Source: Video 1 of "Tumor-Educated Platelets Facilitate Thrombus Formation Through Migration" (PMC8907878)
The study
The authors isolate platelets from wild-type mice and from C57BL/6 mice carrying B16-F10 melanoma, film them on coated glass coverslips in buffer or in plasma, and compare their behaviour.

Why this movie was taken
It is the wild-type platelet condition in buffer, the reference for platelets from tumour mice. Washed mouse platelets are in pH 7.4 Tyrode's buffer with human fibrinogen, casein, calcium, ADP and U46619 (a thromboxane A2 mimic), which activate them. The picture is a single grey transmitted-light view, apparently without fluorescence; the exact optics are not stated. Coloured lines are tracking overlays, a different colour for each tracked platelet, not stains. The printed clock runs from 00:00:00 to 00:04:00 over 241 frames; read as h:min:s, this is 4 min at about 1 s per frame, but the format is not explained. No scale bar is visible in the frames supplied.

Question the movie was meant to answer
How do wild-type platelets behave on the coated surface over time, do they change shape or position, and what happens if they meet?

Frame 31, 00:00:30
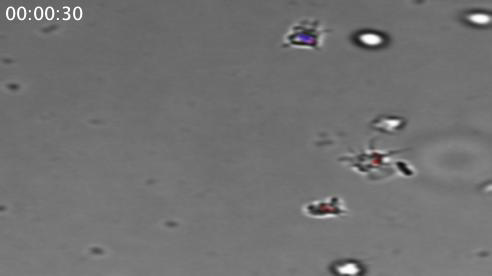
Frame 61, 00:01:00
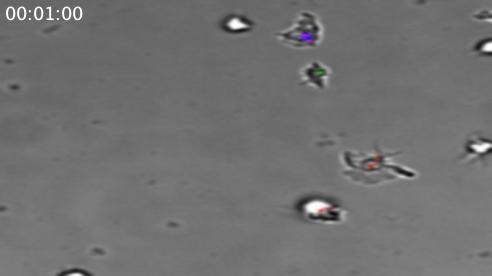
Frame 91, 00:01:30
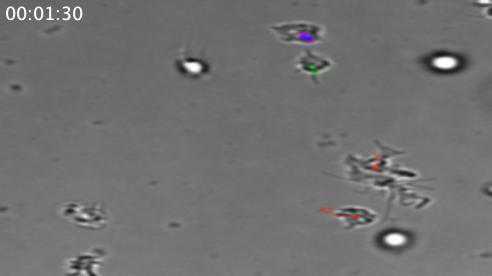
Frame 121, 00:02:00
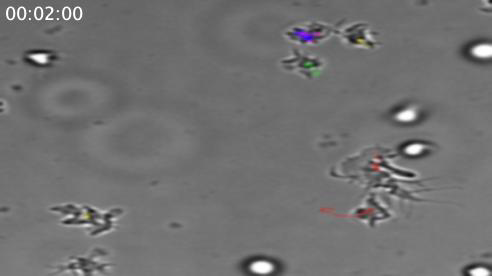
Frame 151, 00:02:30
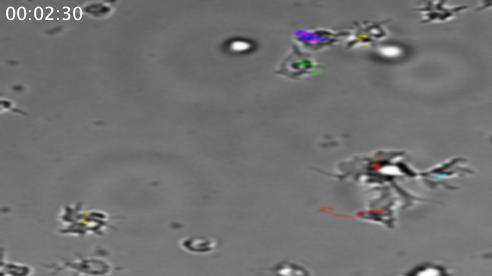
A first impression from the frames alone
A long filopodium from the group reaches toward the lower platelet just as that platelet starts moving to the group. Seen: the lower platelet hardly advances up to about 1:08. At 1:15 the newcomer's long straight filopodium points at it, with the tip at or close to its near edge. At 1:22 and 1:29 the filopodium has swung toward the group, its tip still beside the platelet, which has moved the same way; a stout arm bridges them by 1:49. This challenges my summary, which treated the first part of this movement as occurring apart from the group and so as the best case for crawling. Inference: a neighbour's filopodium may have caught and pulled the platelet, or guided it. Known: activated platelets can pull on fibrinogen through integrins and myosin. Contact at the tip is not resolved, so chance timing remains possible.

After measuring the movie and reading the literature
Platelet crawls toward neighbour's filopodium; no pull shown
In one event, a long thin arm from a platelet group pointed at a lone platelet just as it sped up, but no touch was resolved, the arm did not shorten as the platelet came closer, and the platelet's front was already advancing, so it most likely crawled there by itself.

Activated platelets on fibrinogen put out needle-like filopodia, then a broad front, and may crawl. Did one lone platelet crawl to a group, or was it fetched by a filopodium? This is one event, and the tests that would decide cause (cutting the link, blocking myosin, a membrane label) cannot be run on this file.

The filopodium is real. After a newcomer lands at f69-71, a straight process appears; at f76 its tip lies at the rim of the lower platelet's halo. Two frames later the tip is about 20 px further right, and it then hardly moves until about f90. The platelet's centroid speeds up then, from 0.33 to 1.36 px per frame, with a break at f75 (73-77). The reader saw a true coincidence.

A pull is not supported. First, the platelet's front was already advancing from about f66, at 1.1-1.3 px per frame, and at three of four thresholds changed little after f76; the strictest showed a rise with large errors. Its rear had begun to draw in by about f62. Second, the gap grew from 12 to 25 px as the filopodium shortened at f76-78, as with a free or released tip. Third, the fastest movement, f84-89, came with the filopodium nearly still and longer than at f78. Fourth, no dark link stands out from an empty-target null in f73-92, though this test also misses some visible links. The stout bridge at f108-111 grows from the lower platelet itself after it had stalled.

Against me: a one-frame touch at f76 is unresolved; steps of 2.1 and 5.5 px at f77-78 follow the tip's direction, though similar steps at f85-86 occur with a still tip; and this platelet's fastest stretch, 1.85 px per frame, beats all six others tracked, 0.50-1.22. A touch trigger therefore stays possible.

In Video 2 two tumour-educated platelets are joined by a thin thread around f193-211 and approach, but the mover was already heading there. Videos 3 and 5 showed no analogue on sampled frames.

The source paper shows this field in Figure 1E and says wild-type platelets migrate into contact; it does not discuss the filopodium. Its panel times imply roughly 9-16 s per frame, so the printed clock is probably not real time, and single-frame causal readings are weak. Autonomous, lamellipodium-led platelet migration (PMC7666582) and filopodial pulling through fibrin (PMC5668372) are established. Ordinary crawling is the best reading.

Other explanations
1. A brief touch at f76 triggered or steered the faster phase (about 15%). For: timing of the centroid break, unresolved contact, highest speed of 7 platelets. Against: front already advancing; tip gone by f77; one event.
2. The filopodium caught and dragged the platelet (about 5%). For: same-direction steps at f77-78; an unresolved thread cannot be excluded, and the link test misses some visible links. Against: gap doubles as the filopodium shortens; fastest motion with a still, longer filopodium.
3. Attraction to the group by released agonist or a fibrinogen difference (about 6% as a separate cause; cannot be cleanly separated from crawling). For: net motion ends at the group. Against: one platelet gives no test of direction bias.
4. Drift, splice or overlay artefact (under 2%). Drift about 1 px; inter-frame difference at f78 4.93 against median 4.72. An uneven frame interval is possible from the figure labels and could distort apparent speed.

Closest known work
Nearest: PMC7666582 (passages opened): platelets on fibrinogen make filopodia, then a dominant lamellipodium that sets the leading edge and predicts migration direction; single platelets migrate autonomously. Same: one-sided front, then translocation. Differs: mainly human platelets in vitro; neighbour contact not addressed in the passages read. Left as new: only an untested touch trigger.
PMC5668372 (passages opened): filopodia pull fibrin fibres hand over hand and bring neighbouring platelets together. Differs: through 3D fibrin fibres, not seen here.
PMC4776100 (passages opened): tracks individual filopodia of spreading platelets; says filopodia connect platelets to each other. Differs: no transport of a neighbour in the passages read.
PMC8616354 (passages opened): haptotactic platelet migration by phase contrast; no neighbour pulling in the passages read.
PMC13385270 (abstract only): platelet-derived tethers under flow; a different process.
PMC8907878 (source, opened): wild-type platelets migrate into contact.

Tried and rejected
Automatic tip finder (a check printout): jumped between branches; replaced by row-by-row ridge read. First segmentation: contaminated by beads, used only on clean frames. Rear fits after f76: biased by the red overlay at x=320, ignored. A faint mark near (391,220), present from f71, is a fixed speck, not the tip. First bootstrap failed, redone in a check. Duplicate frames: none found. Video 2 thread as a proven pull: rejected, the mover was already travelling toward its partner. Base rate of speed in other platelets: did not make this platelet look ordinary, so confidence lowered from 80% to 72%.

